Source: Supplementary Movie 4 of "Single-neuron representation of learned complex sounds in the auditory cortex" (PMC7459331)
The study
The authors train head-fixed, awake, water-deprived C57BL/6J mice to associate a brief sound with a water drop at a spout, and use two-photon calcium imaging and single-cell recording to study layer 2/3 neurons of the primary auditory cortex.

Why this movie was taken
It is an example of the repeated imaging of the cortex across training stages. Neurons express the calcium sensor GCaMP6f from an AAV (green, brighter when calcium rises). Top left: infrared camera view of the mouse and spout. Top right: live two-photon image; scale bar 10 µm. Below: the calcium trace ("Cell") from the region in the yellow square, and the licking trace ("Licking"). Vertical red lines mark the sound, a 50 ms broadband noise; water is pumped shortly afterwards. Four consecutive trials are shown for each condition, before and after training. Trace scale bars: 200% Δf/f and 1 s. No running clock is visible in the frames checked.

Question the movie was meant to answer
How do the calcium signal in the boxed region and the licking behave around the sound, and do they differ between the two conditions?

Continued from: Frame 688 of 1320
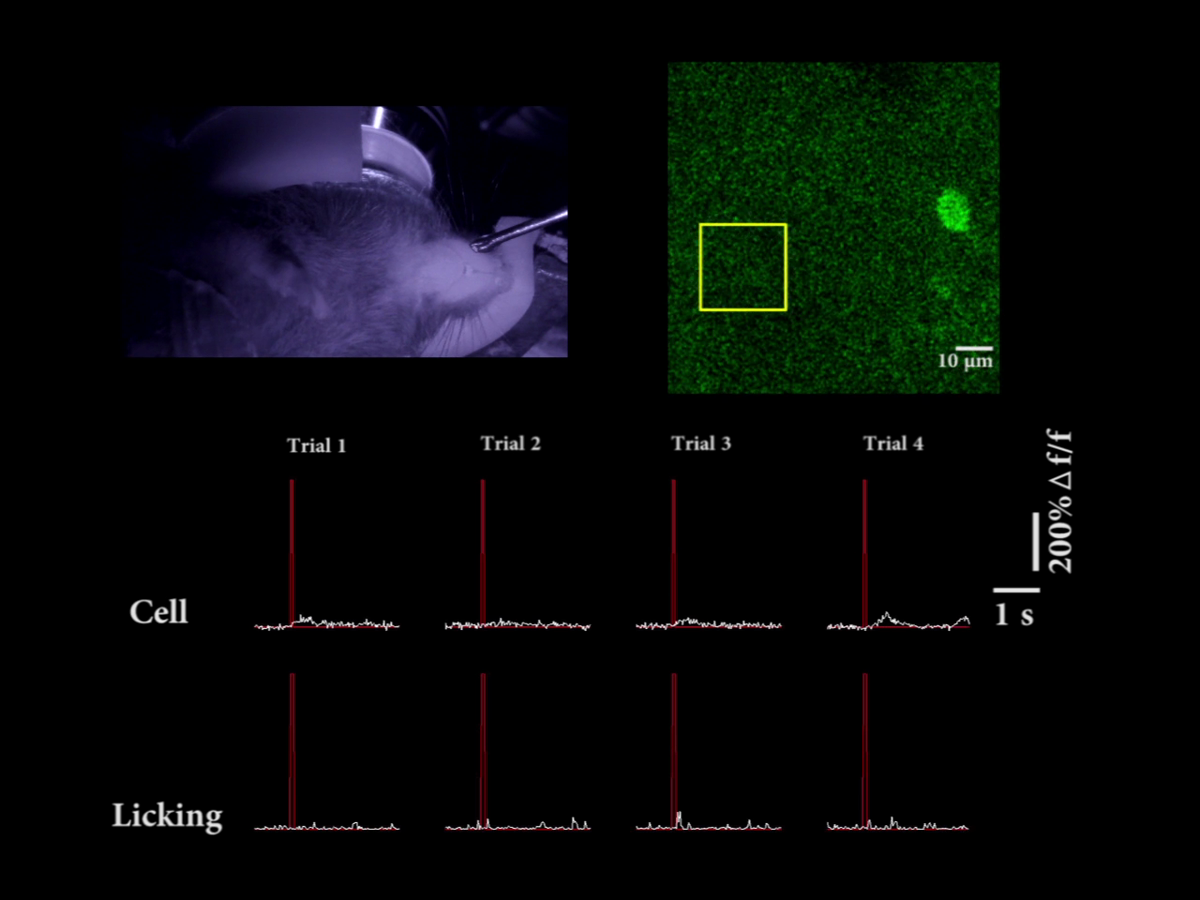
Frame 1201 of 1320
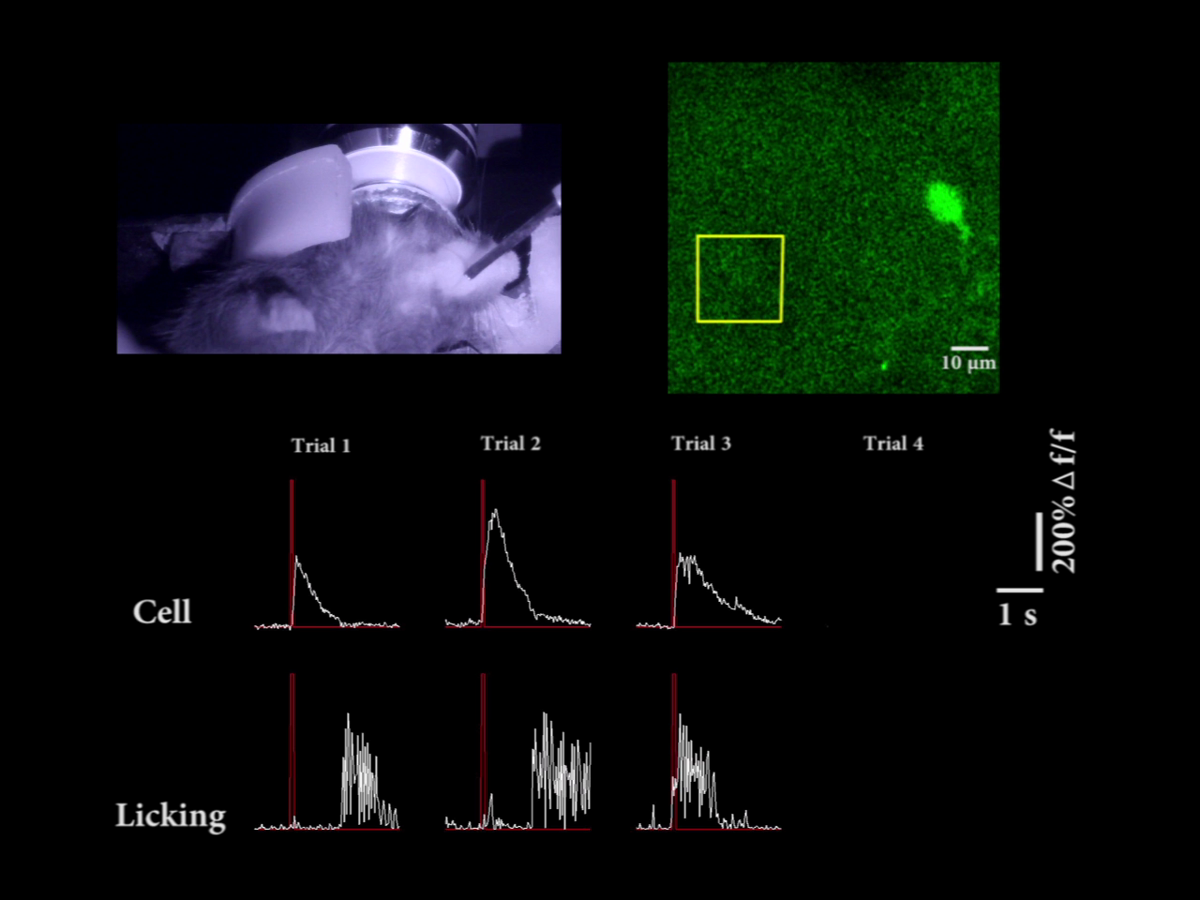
The boxed neuron now responds strongly to the noise, and the mouse licks in bouts on all three completed trials of what the title card calls the trained stage. Calcium rises steeply at the sound to about 250%, 400% and 260% Δf/f, several times the naive maximum. Each time the soma itself fills with signal, along with a process leaving its base, which suggests a burst of spikes, though calcium cannot give the count. The wider neuropil also brightens by about 10–20% and fades within several hundred milliseconds, so other sound-driven inputs or cells respond too.

In trials 1 and 2, bouts begin about 1.05 s after the noise, when calcium is almost back at baseline, so the bout cannot have triggered the response. Trial 2 adds one small, isolated lick-like movement about 0.15 s after the sound. In trial 3, licking begins within about 0.05 s of the sound, too closely to be confidently called a reaction to it, and a small deflection 0.45 s earlier shows the mouth already moving. Calcium there decays over about 2 s; movement or reward input might prolong it. Tissue shifts of 4–5 µm accompany the bouts, but the slow decay persists when the soma is followed through them. Some licking may be water collection rather than anticipation.

The same soma, dim ring and all, sits at nearly the same distance from the bright neighbour as in the naive set, with similar resting contrast against the neuropil. The steep responses are therefore unlikely to come from simply focusing on a different cell. Strengthened synapses, disinhibition or greater arousal could underlie the change. The small naive rises now look like weak firing of this same neuron in trials 1 and 4; trial 3 stays ambiguous.

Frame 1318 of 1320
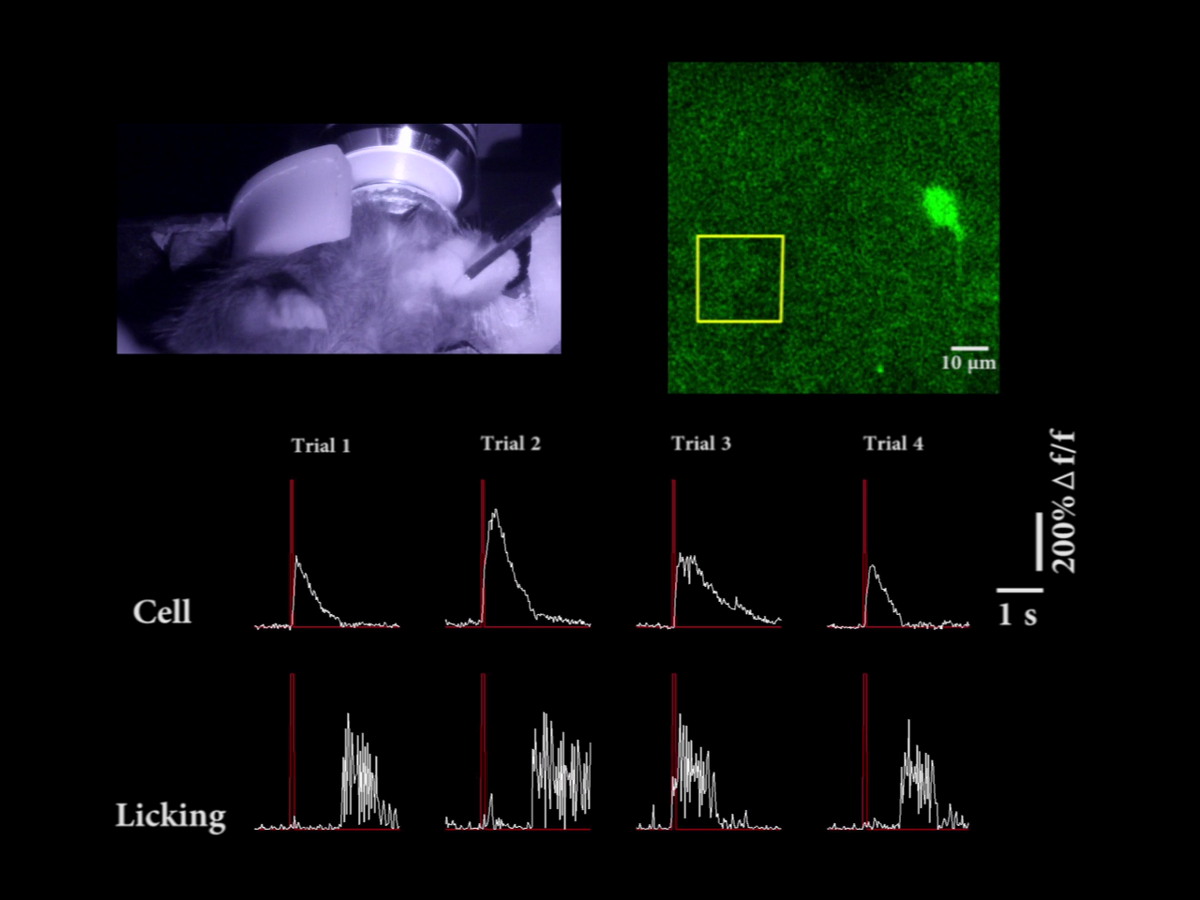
The boxed neuron answers the noise for a fourth consecutive time. Its soma, about 10 µm across with a darker centre where GCaMP6f is probably excluded from the nucleus, brightens just after the sound, along with a process at its base. Calcium peaks near 210% Δf/f within about 0.2 s and returns to baseline by 0.8 s, so neuropil cannot account for most of the signal. The surrounding neuropil brightens by about 20%, as it did in the three trials before, which points to wider sound-driven input. The bright neighbour shows no transient, but its soma is at the top of the display range in this set, so a response there would be hidden.

The mouse starts licking only about 0.75 s after the sound, as calcium reaches baseline, and the trace stays flat through the bout even though the tissue shifts by up to 6 µm. Licking alone therefore does not visibly drive this neuron, which weakens the suggestion that it prolonged trial 3's decay.

Across conditions, weak, inconsistent signals without licking became large, reliable sound responses with licking bouts. Learning-related strengthening is plausible. The same soma was in view in both sets, so a change of focal plane is a weak explanation, but one cell cannot exclude arousal or engagement, and with water delivery unmarked, licking may be collection rather than anticipation.

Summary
Layer 2/3 auditory cortical neurons receive sound-driven input, and GCaMP6f reports their spiking indirectly as a calcium rise. At the naive stage the boxed soma is present as a faint ring and gives small, inconsistent signals after the noise. The traces peak at about 20–50% Δf/f within roughly 0.3–0.5 s, and trial 2 has no clear response. In trials 1 and 4 the soma visibly brightens more than its neuropil, although in trials 3 and 4 the live image seems to run about a second behind the traces. The mouse makes only minor mouth, forelimb and whisker movements and no licking bout for about 2.3 s after the sound.

At the trained stage the same soma responds on all four trials. Calcium rises steeply, peaks at about 210–400% within roughly 0.1–0.3 s, and falls to near baseline by about 0.8–1.1 s, except in trial 3, where decay takes about 2 s. The wider neuropil also brightens by about 10–20%. The mouse licks in a bout on every trial, starting about 0.75–1.05 s after the sound in trials 1, 2 and 4, and within about 0.05 s of it in trial 3.

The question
Yes, they differ. The naive set shows weak, unreliable calcium signals without licking bouts (frames 121–688). The trained set shows large, sound-locked calcium responses and a bout on every trial (frames 751–1318). In three of those four trials the neuron responds well before the bout begins, so the bout cannot trigger those responses. In trial 3 licking starts too close to the sound to be clearly evoked by it.

The movie answers the descriptive question clearly for this cell, but the causal one only partly. The stages are labelled, and the same soma with similar resting contrast appears in both, which makes a focal-plane explanation weak. One cell and four trials still cannot separate learning from arousal or engagement, and with water delivery unmarked, licking may be anticipation or collection. In another trained mouse of this study, imaged with Cal-520 (Supplementary Movie 5), one cell gave transients of about 300–550% to every noise while a nearby cell barely responded, so strong responses recur but not in every neuron.

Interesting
1. Calcium decay slows in trial 3, when licking starts with the sound, and this holds when the soma is followed through the tissue movement. Firing may be prolonged by reward, arousal or movement input, although trial 4's calcium trace stays flat during licking. Confidence is low. Cell-attached recording with water omitted or delayed on some trials would test this.

2. Response size does not track licking latency: trials 1 and 2 start licking at the same time but peak near 245% and 405%. The neuron may signal the sound or its significance rather than set action timing. Confidence is low to moderate with four trials. Many trials, with pupil and whisker tracking and brief optogenetic silencing, would test it.

3. The bright neighbour shows no sound-locked transient at the naive stage. At the trained stage it is brighter still and its display saturates, so a response there could be hidden. It may overexpress the sensor or hold high calcium, and a different cell type is possible. Confidence in the persistent brightness is high, in its cause low. Its unsaturated trace, a calcium-insensitive reference fluorophore and targeted patching would separate these.

